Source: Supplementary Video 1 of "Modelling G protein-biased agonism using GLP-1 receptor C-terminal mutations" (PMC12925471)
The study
The authors change three serine doublets in the receptor's C-terminal tail, putative phosphorylation sites, to alanine. They compare wild-type and mutant receptors in HEK293-derived cells and pancreatic β-cell models, looking at β-arrestin, receptor location and signalling after agonist.

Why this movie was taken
It is part of the basic comparison of the two receptors. Live HEK293-derived Flp-In cells stably express SNAP-tagged human GLP-1R: wild-type (left, hGLP1R-WT) or the triple mutant with all three doublets changed (right, hGLP1R-TM). Surface receptor levels are similar in the two lines. The grey signal is taken to be β-arrestin-2 tagged with the green fluorescent protein mNeonGreen; its brightness varies between cells. Spinning-disc confocal, 100x oil objective, 37 °C. The printed clock runs from -57 s to 240 s, with images about 3 s apart judging by the file; 0 s is presumably when 1 µM GLP-1, a saturating dose, is added. Scale bars 10 µm.

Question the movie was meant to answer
How is β-arrestin-2 distributed in the cells before and after GLP-1, and does this depend on which receptor they carry?

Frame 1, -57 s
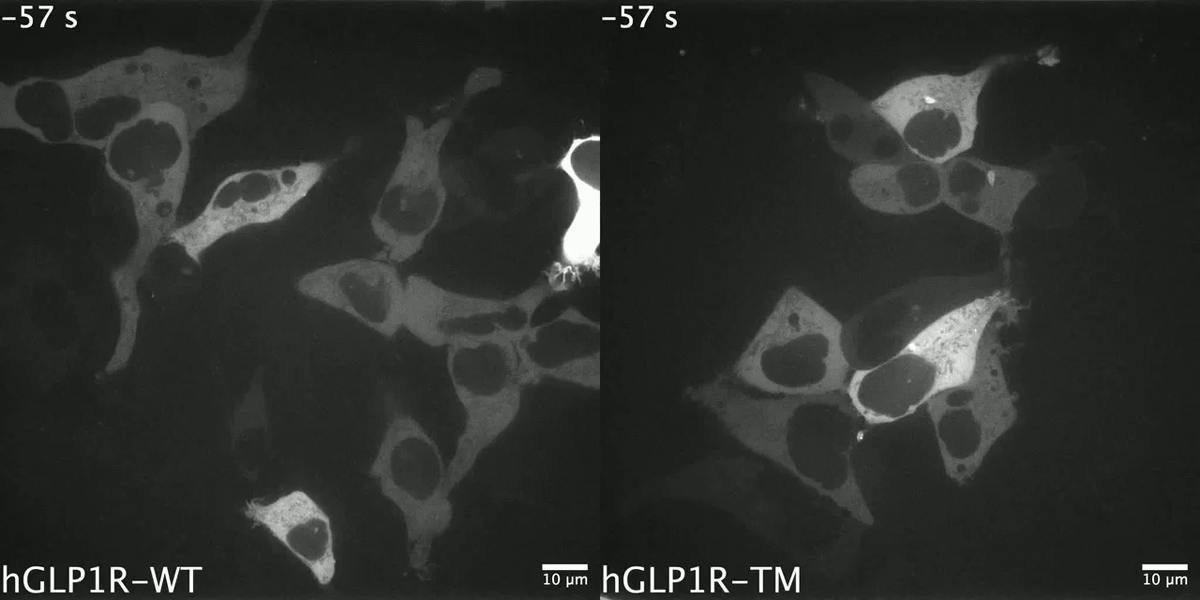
Before agonist, β-arrestin-2 is idle in the cytosol of both cell lines. GLP-1R is a class B G protein-coupled receptor that, when it binds GLP-1, activates Gs and raises cAMP. In GPCRs generally, kinases (GRKs) then phosphorylate the active receptor's C-terminal tail, and β-arrestin moves from the cytosol to bind the phosphorylated tail and receptor core, limiting G protein coupling and, for many receptors, aiding endocytosis. The triple mutant lacks three serine doublets that may carry these phosphates, so GLP-1 will test whether arrestin recruitment depends on them. The receptor itself is not shown here; its activity must be read from where arrestin goes.

At -57 s, mNeonGreen-β-arrestin-2 fills the cytoplasm fairly evenly and leaves the nuclei dark, as expected because β-arrestin-2 carries a nuclear export signal. Small dark holes are probably vacuoles or other organelles that exclude it. No continuous rim marks the cell edges in wild-type or mutant cells, so there is no obvious recruitment at rest. A few mutant cells hold compact bright spots, which, this early, cannot be a response to GLP-1 and may be aggregates of the tagged protein. Expression differs greatly between cells, so each cell is best compared with itself over time.

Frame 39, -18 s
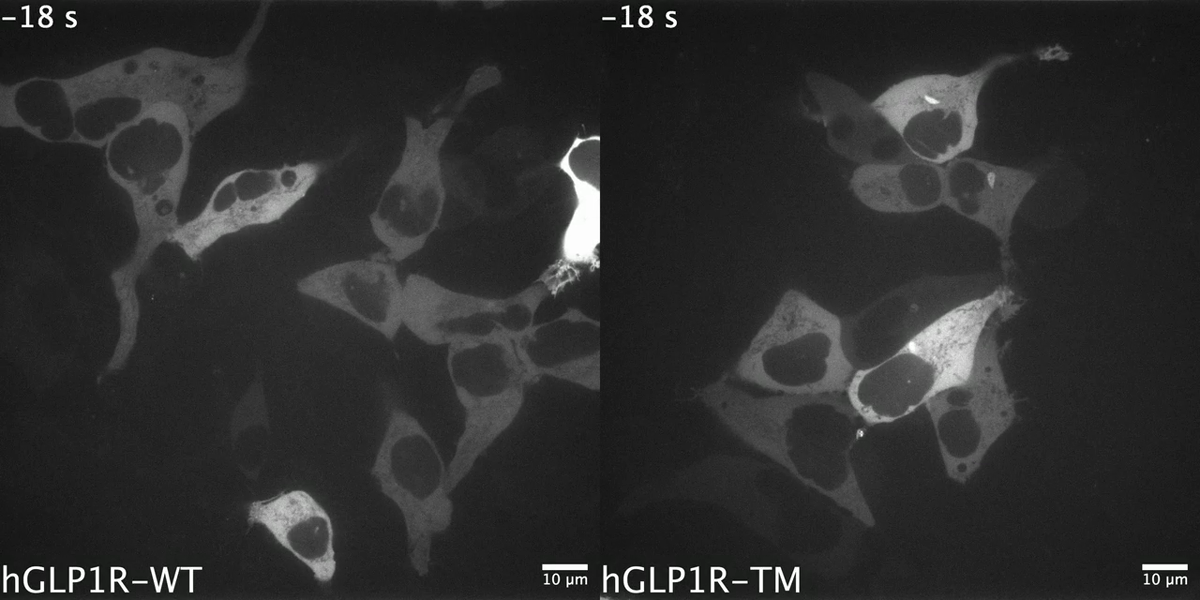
Β-arrestin-2 stays in its resting state: over these 39 s it remains spread through the cytoplasm and out of the nuclei in both lines, with no rim or new spots building up at the plasma membrane. Without agonist, neither receptor visibly holds arrestin at the surface, although a small bound fraction could be hidden by the bright cytosolic pool. This steady baseline means that a lasting shift after GLP-1 would be hard to put down to drift or spontaneous movement.

The cells are alive and active meanwhile. The frilled edge beside the brightest wild-type cell and the thin tip of an upper mutant cell keep changing shape, probably through actin-driven ruffling. Arrestin signal in these folds probably reflects cytosol carried within them rather than receptor binding. The compact bright spots in mutant cells persist almost in place, which fits stable aggregates or arrestin held on an internal structure better than short-lived endocytic sites.

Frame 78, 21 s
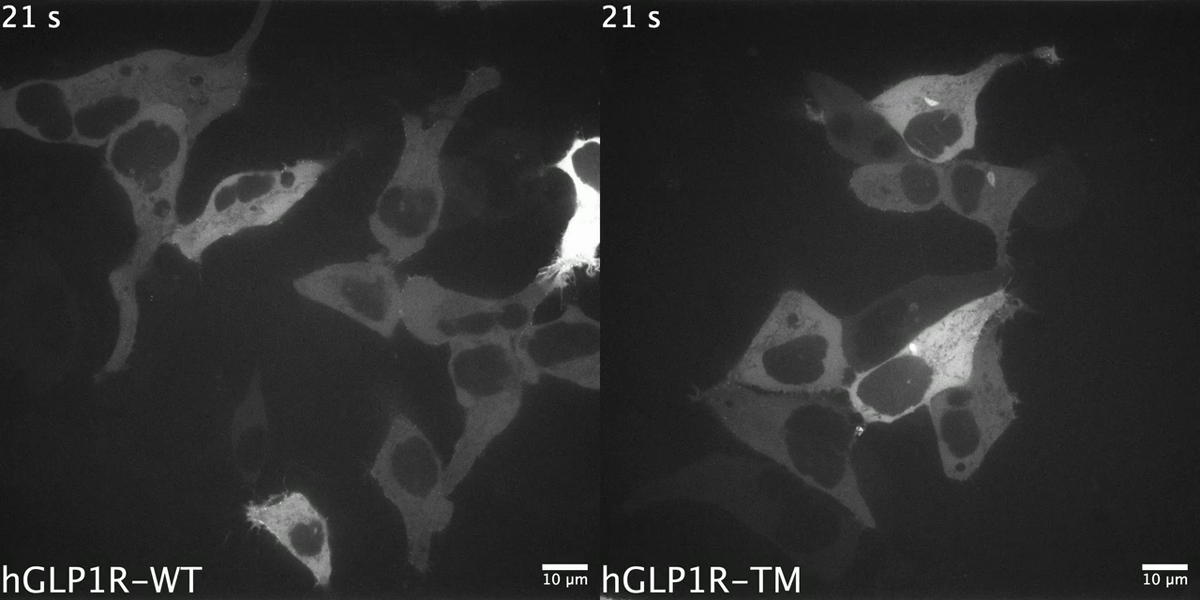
Β-arrestin-2 is starting to reach the plasma membrane in both lines. The edges of several dim wild-type cells, smooth at 12 s, gain fine dots by 18-21 s, and the bright lower wild-type cell shows a few from about 15 s. The smaller upper mutant cells also gain a few faint dots along their edges from about 18 s, so the mutant response does not look clearly later. If 0 s marks GLP-1 addition, this delay fits the steps needed first: ligand binding, receptor activation and, for the wild type, probably phosphorylation by GRKs. The dots could be small receptor–arrestin clusters, perhaps at clathrin-coated pits, but they are faint and need to persist to count as recruitment. Most arrestin is still cytosolic in both lines.

Cell edges respond sooner, from about 6 s. The bright lower wild-type cell grows fine spikes, and the frill of the brightest cell becomes a fringe of projections. Some mutant cells also gain spiky tips, so this probably does not require the serine doublets. Actin remodelling driven by G protein signalling is possible, but fluid flow or a small focus shift on addition could contribute.

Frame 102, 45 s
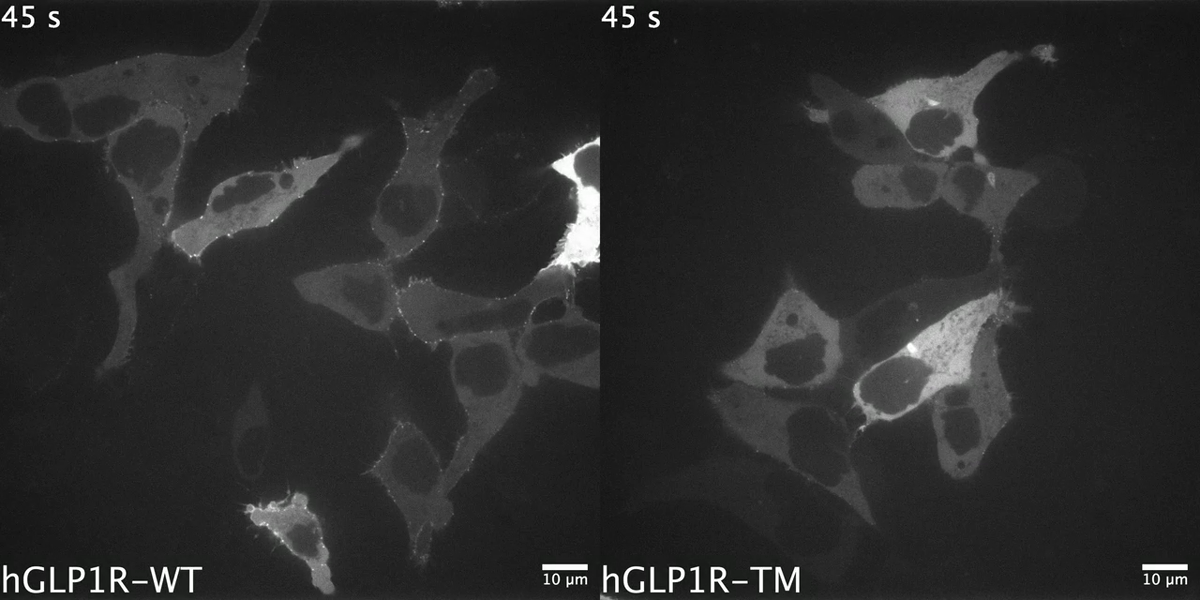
Β-arrestin-2 is now clearly being recruited to the wild-type plasma membrane. From 24 s the dots multiply and brighten, and by 36-45 s they bead the edges of most wild-type cells, including the contact between two central neighbours; even a barely expressing cell becomes outlined by them. Many dots hold their place over several images, as expected if cytosolic arrestin is being captured by activated, phosphorylated receptors. Its concentration into spots rather than an even rim suggests that complexes cluster, probably at clathrin-coated structures, but clathrin is not labelled and no internalisation is evident yet. Meanwhile, dim wild-type cells lose roughly 15-30% of their cytoplasmic signal while their nuclei keep theirs, which bleaching would not do, so the cytosol is supplying the membrane.

The mutant receptor recruits too, but far less. A sparse set of dots persists along the edges of the smaller upper mutant cells and on the thin strand below them, and the right-hand neighbour of the brightest mutant cell gains several from about 27 s. Mutant cytoplasm barely falls. With similar surface receptor levels, this points to the serine doublets setting how much arrestin is held; other tail sites or the receptor core could support the remainder.

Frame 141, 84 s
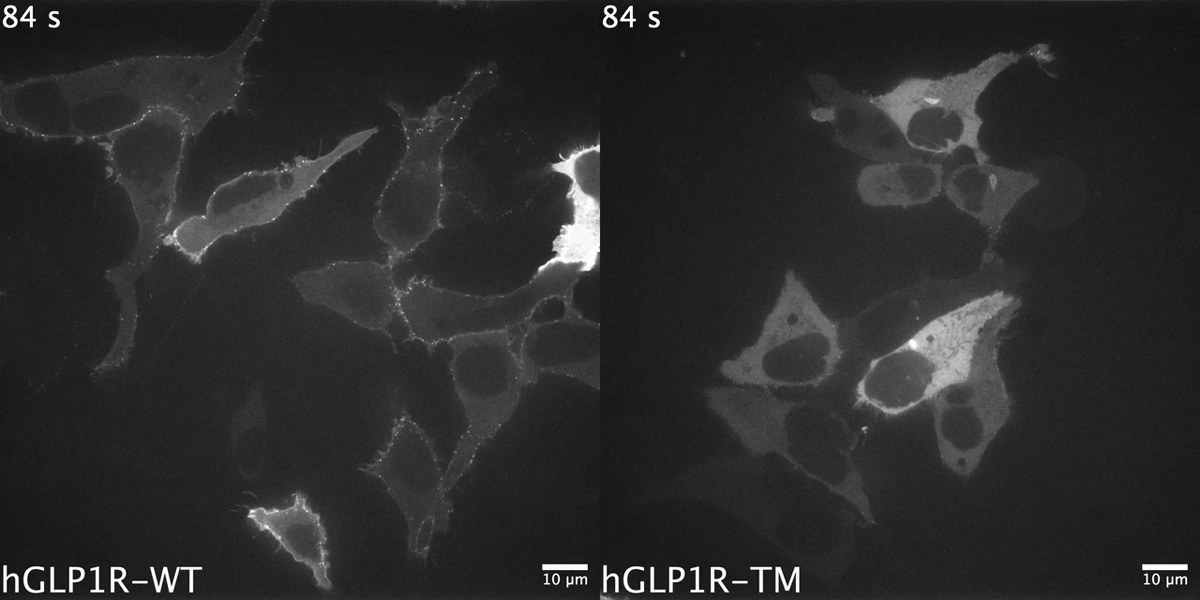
Wild-type receptors keep drawing β-arrestin-2 out of the cytosol, and recruitment now reaches cells that express more of it. Dots at the membrane brighten and become more closely packed, especially where the two central cells meet. The elongated cell and the bright lower cell develop clear rims that stand out from their interiors. Dim wild-type cells have lost roughly a quarter to a half of the cytoplasmic signal they had at 0 s, while their nuclei have lost almost none, so the nuclei contrast less with the cytoplasm. Bleaching would dim both, so arrestin is being transferred to the membrane, and the nuclear pool is not visibly drained to replace it. The brightest cell is too saturated to judge.

Dots also appear inside the outline of the upper central cell. They could be early endocytic vesicles, but membrane above or below the focal plane would look similar, so internalisation remains unproven.

Mutant cells gain a thinner set of dots. By now the right-hand neighbour of the brightest mutant cell has a short beaded stretch of edge, and a few dots line the triangular cell and the smaller upper cells, yet their arrestin remains mainly cytosolic. Mutant edges also shift and their connections thin. The serine doublets therefore seem important for how much arrestin is recruited, rather than for whether any is recruited.

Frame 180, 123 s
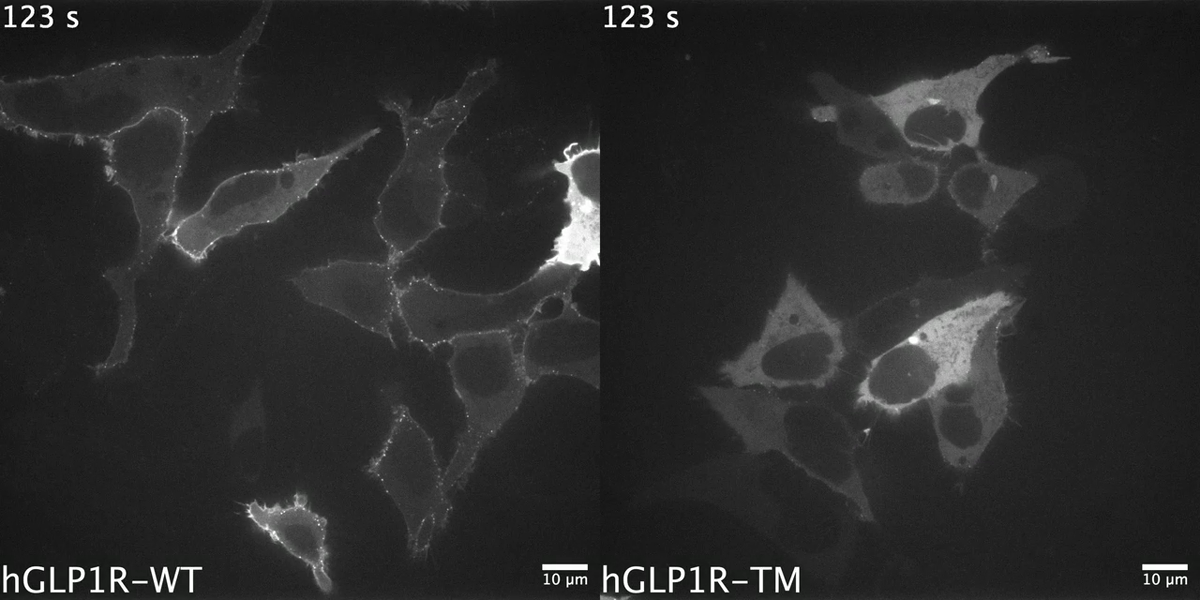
Wild-type receptors now hold β-arrestin-2 at the plasma membrane, and recruitment is slowing toward a steady state. Most of the beaded rims seen at 84 s remain, becoming somewhat more continuous along the edges and contacts of the dim cells, but few new sites appear. Probably, new binding is now nearly matched by release, or the supply of phosphorylated receptor or free arrestin has become limiting. The many dots that stay near their original positions fit clustered complexes held at the surface, perhaps in clathrin-coated pits. One very dim wild-type cell still has no dots and keeps its cytosolic signal; it may have few receptors, or lie partly out of focus.

The dots inside the upper central cell do not build up. As the brightest wild-type cell falls below saturation, round spots show beside its nucleus; they could hold internalised arrestin or could have been hidden there before. Receptors could also be internalised after shedding arrestin, which this label would miss.

Several mutant cells keep their sparse edge dots, now ringing parts of the two smaller upper cells, so the mutant response is weak and not merely late. Most mutant arrestin stays cytosolic. Mutant cytoplasm dims slightly, but nuclei hold their signal in both lines, so bleaching explains little of the much larger wild-type loss. Projections keep moving, including a new curled one on the brightest wild-type cell.

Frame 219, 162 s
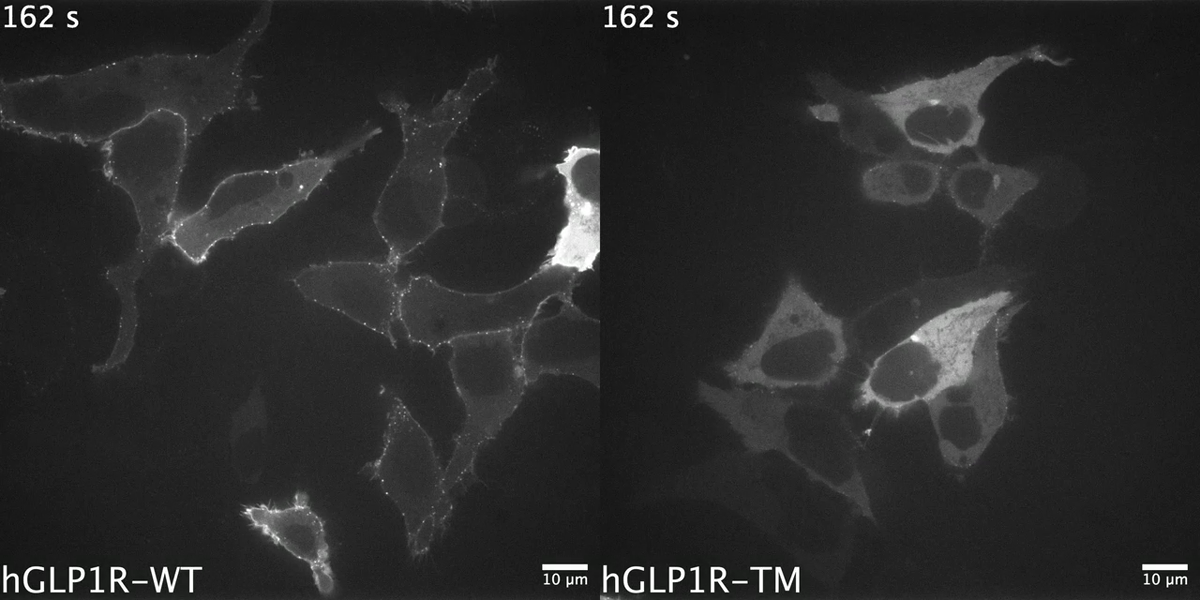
Wild-type receptors continue to hold β-arrestin-2 at the plasma membrane, near the plateau reached by 123 s. The beaded edges and contacts persist with little net gain, and the cytosolic pool does not visibly recover. In GPCRs generally, a lasting phosphorylated tail can support prolonged arrestin binding; here, steady rims could also reflect exchange of individual arrestin molecules, which these images cannot resolve.

A few spots now stand out inside cell outlines. One in the elongated cell appears at 129 s, fades at 138 s, then returns and stays bright from about 144 s, as a structure moving through the focal plane might. Another, about 2 µm inside the right edge of the upper central cell, strengthens in place from about 147 s, near a bright edge cluster that was already there. More round spots are distinguishable beside the nucleus of the brightest cell. These may be receptor–arrestin clusters or early endocytic carriers, but none is seen leaving the membrane, and most dots remain peripheral.

Mutant cells keep weak recruitment: faint beads ring parts of the two smaller upper cells and line the right-hand neighbour of the brightest mutant cell, while most of their arrestin stays cytosolic and out of the nuclei. The gap between the receptors is thus one of amount and has lasted more than two and a half minutes. The brightest wild-type cell retracts its curled projection while a mutant tip bends, so protrusions still remodel in both lines.

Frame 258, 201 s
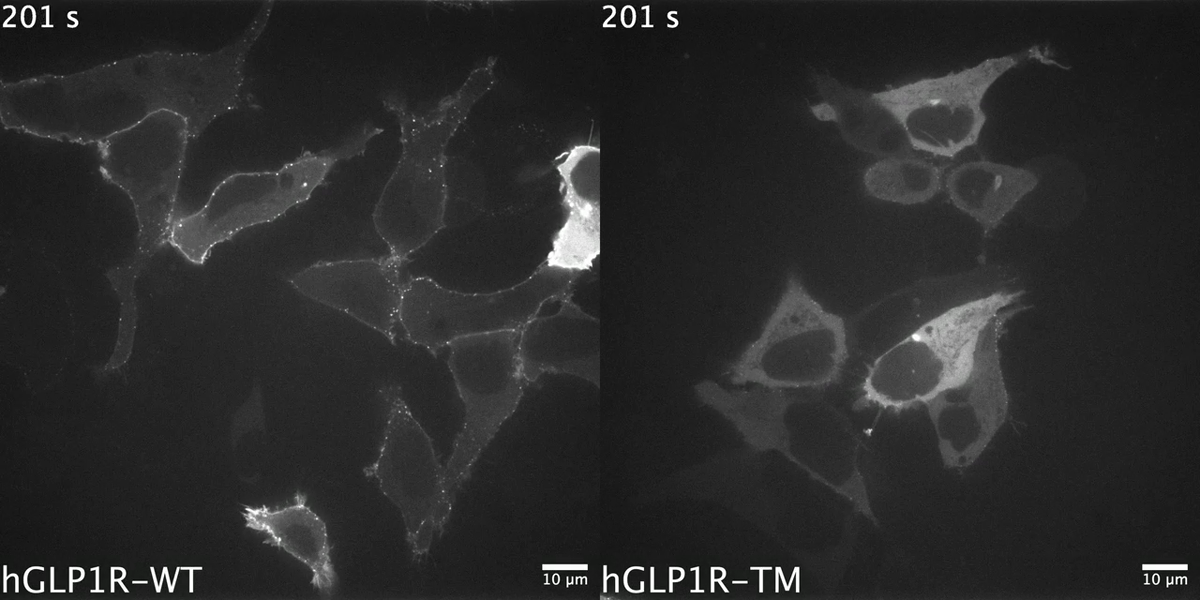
Wild-type receptors still hold β-arrestin-2 at the plasma membrane more than three minutes after GLP-1, with no clear further gain or return to the cytosol. Beaded edges and cell contacts persist, so phosphorylated receptor is probably being maintained while the agonist remains. The spot inside the elongated cell stays bright almost in place and a few persist in the upper central cell, but none is seen moving inward. Any endocytosis is therefore not carrying a visible wave of arrestin into the cells.

Mutant arrestin remains mostly cytosolic, but faint dots persist along the edges of several mutant cells: the triangular one, the two smaller upper ones and the right-hand neighbour of the brightest. In other work on GLP-1R, changing serines 442, 444 and 445 together markedly reduced arrestin recruitment, yet low phosphorylation was still found at other tail serines (PMC12235690). Such sites, or the receptor core, could support the weak binding here, although some dots may be small membrane folds.

Actin-rich projections probably keep remodelling: the brightest wild-type cell extends a thin filament and a curved side projection, and the bright lower cell's fringe spreads.

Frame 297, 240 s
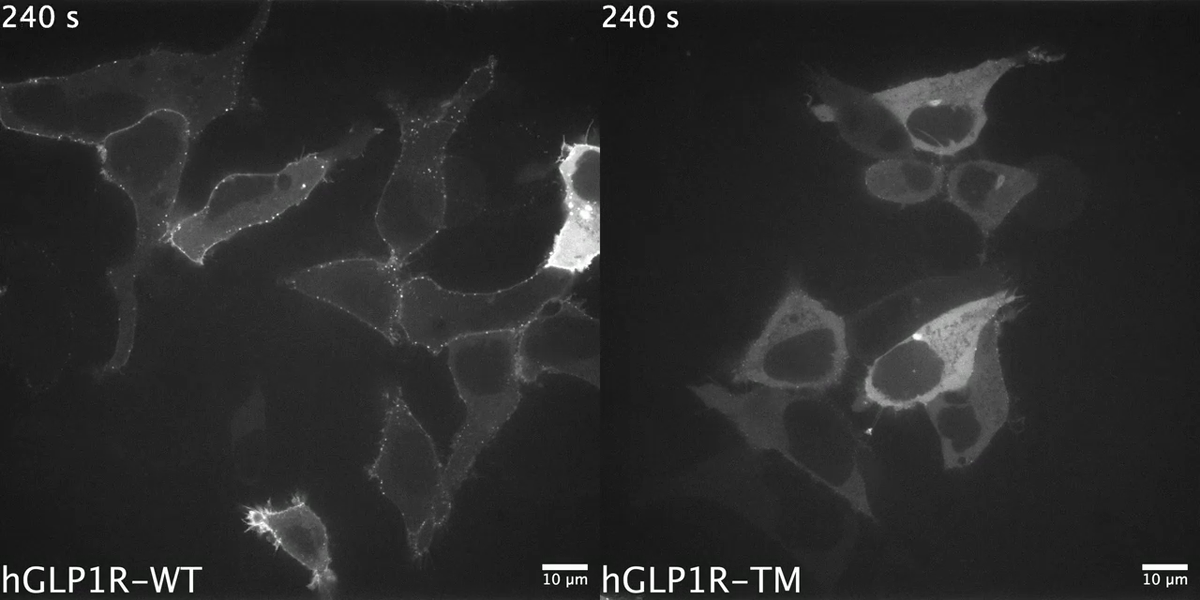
Wild-type receptors still hold β-arrestin-2 at the plasma membrane four minutes after GLP-1, with beaded edges and contacts little changed and no clear return to the cytosol. Continued agonist and tail phosphorylation probably sustain this state. The upper central cell shows somewhat more dots within its outline, gathering around the bright inner spot from about 220 s. They could be early endocytic structures, but a small focus change bringing its upper or lower membrane into view would look similar, and no dot is seen moving inward. The bright spot in the elongated cell stays nearly in place.

Faint edge dots persist in several mutant cells, including the triangular cell and the two smaller upper ones, without building into dense rims, so mutant binding remains weak but sustained. Most mutant arrestin stays cytosolic. Over these four minutes, then, strong recruitment depends on the serine doublets, while a small part does not. Losing phosphorylation sites is the likeliest cause of the drop, although the mutations could also alter the tail's fit to arrestin; phosphorylation is not measured here.

The brightest wild-type cell pulls back its curved side projection, leaving shorter spikes.

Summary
GLP-1R is a G protein-coupled receptor. In such receptors generally, kinases phosphorylate the active receptor's C-terminal tail, and β-arrestin leaves the cytosol to bind it, limiting G protein coupling. From -57 s to -18 s, β-arrestin-2 stayed cytosolic and out of the nuclei in both lines, so neither receptor visibly held it at rest. After the presumed GLP-1 addition at 0 s, faint dots appeared along cell edges by about 18-21 s in both lines. In wild-type cells they beaded the edges by 36-45 s. By 84 s brighter cells had rims too, while dim cells had lost roughly a quarter to a half of their cytosolic signal and almost none of their nuclear signal. Recruitment slowed by 123 s and persisted to 240 s, probably because agonist kept the receptors phosphorylated. Most dots stayed peripheral, perhaps in clathrin-coated structures; a few inner spots brightened, but no inward movement was seen. Mutant cells kept arrestin mainly cytosolic, but several carried sparse edge dots that lasted to 240 s. Cell edges remodelled in both lines.

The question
Before GLP-1, β-arrestin-2 is spread through the cytoplasm in both lines (-57 s). Afterwards its location depends strongly on the receptor: wild-type cells gather it at the plasma membrane, starting around 18-21 s, obvious by 84 s and sustained at 162 and 240 s, whereas several mutant cells gain only sparse dots, with little loss of cytosolic arrestin and no dense rim. The difference is one of amount, with no clear delay. The movie answers this clearly for these fields and four minutes, and supports a need for the serine doublets in strong recruitment. It does not show phosphorylation or separate the three doublets. Nor does it settle internalisation, because the receptor is not shown. Few cells and one field per line limit generality, and one very dim wild-type cell showed no dots.

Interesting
1. Dim wild-type cells lose so much cytosolic arrestin that their nuclei almost stop standing out (84 s), while nuclear signal stays level. Receptors may outnumber arrestin there, so arrestin supply could set the plateau; nuclear arrestin may re-equilibrate slowly, although out-of-focus light could add to the nuclear signal. Sure of the transfer, less of the cause. Test: measure membrane, cytosolic and nuclear signal against receptor number, with bleaching controls.

2. The mutant receptor still gathers a little arrestin, in dots that appear about when the wild-type ones do. Other tail sites may be phosphorylated: in other work a GLP-1R mutant lacking serines 442, 444 and 445 recruited much less arrestin but kept low phosphorylation elsewhere in its tail (PMC12235690). The receptor core could also bind. In the companion movie at about 30 min a mutant cell also has small edge dots. Moderately sure of the binding, unsure of its basis. Test: remove the remaining tail sites or the GRKs, with receptor-negative cells as control.

3. Wild-type arrestin gathers in dots that stay near the surface for minutes. Complexes may be held in clathrin-coated structures, or receptors may internalise after shedding arrestin. Sure of the clustering, unsure of the structure. Test: image SNAP-labelled receptor, clathrin and arrestin together by TIRF, with FRAP for exchange.

4. Cells in both lines gain spikes or change their edges from about 6 s, before visible arrestin recruitment. G protein signalling to actin could act without the doublets, but cells also remodelled before addition and fluid flow could contribute. Low confidence. Test: vehicle addition, receptor-negative cells, Gs or cAMP-pathway inhibition, and an actin reporter.

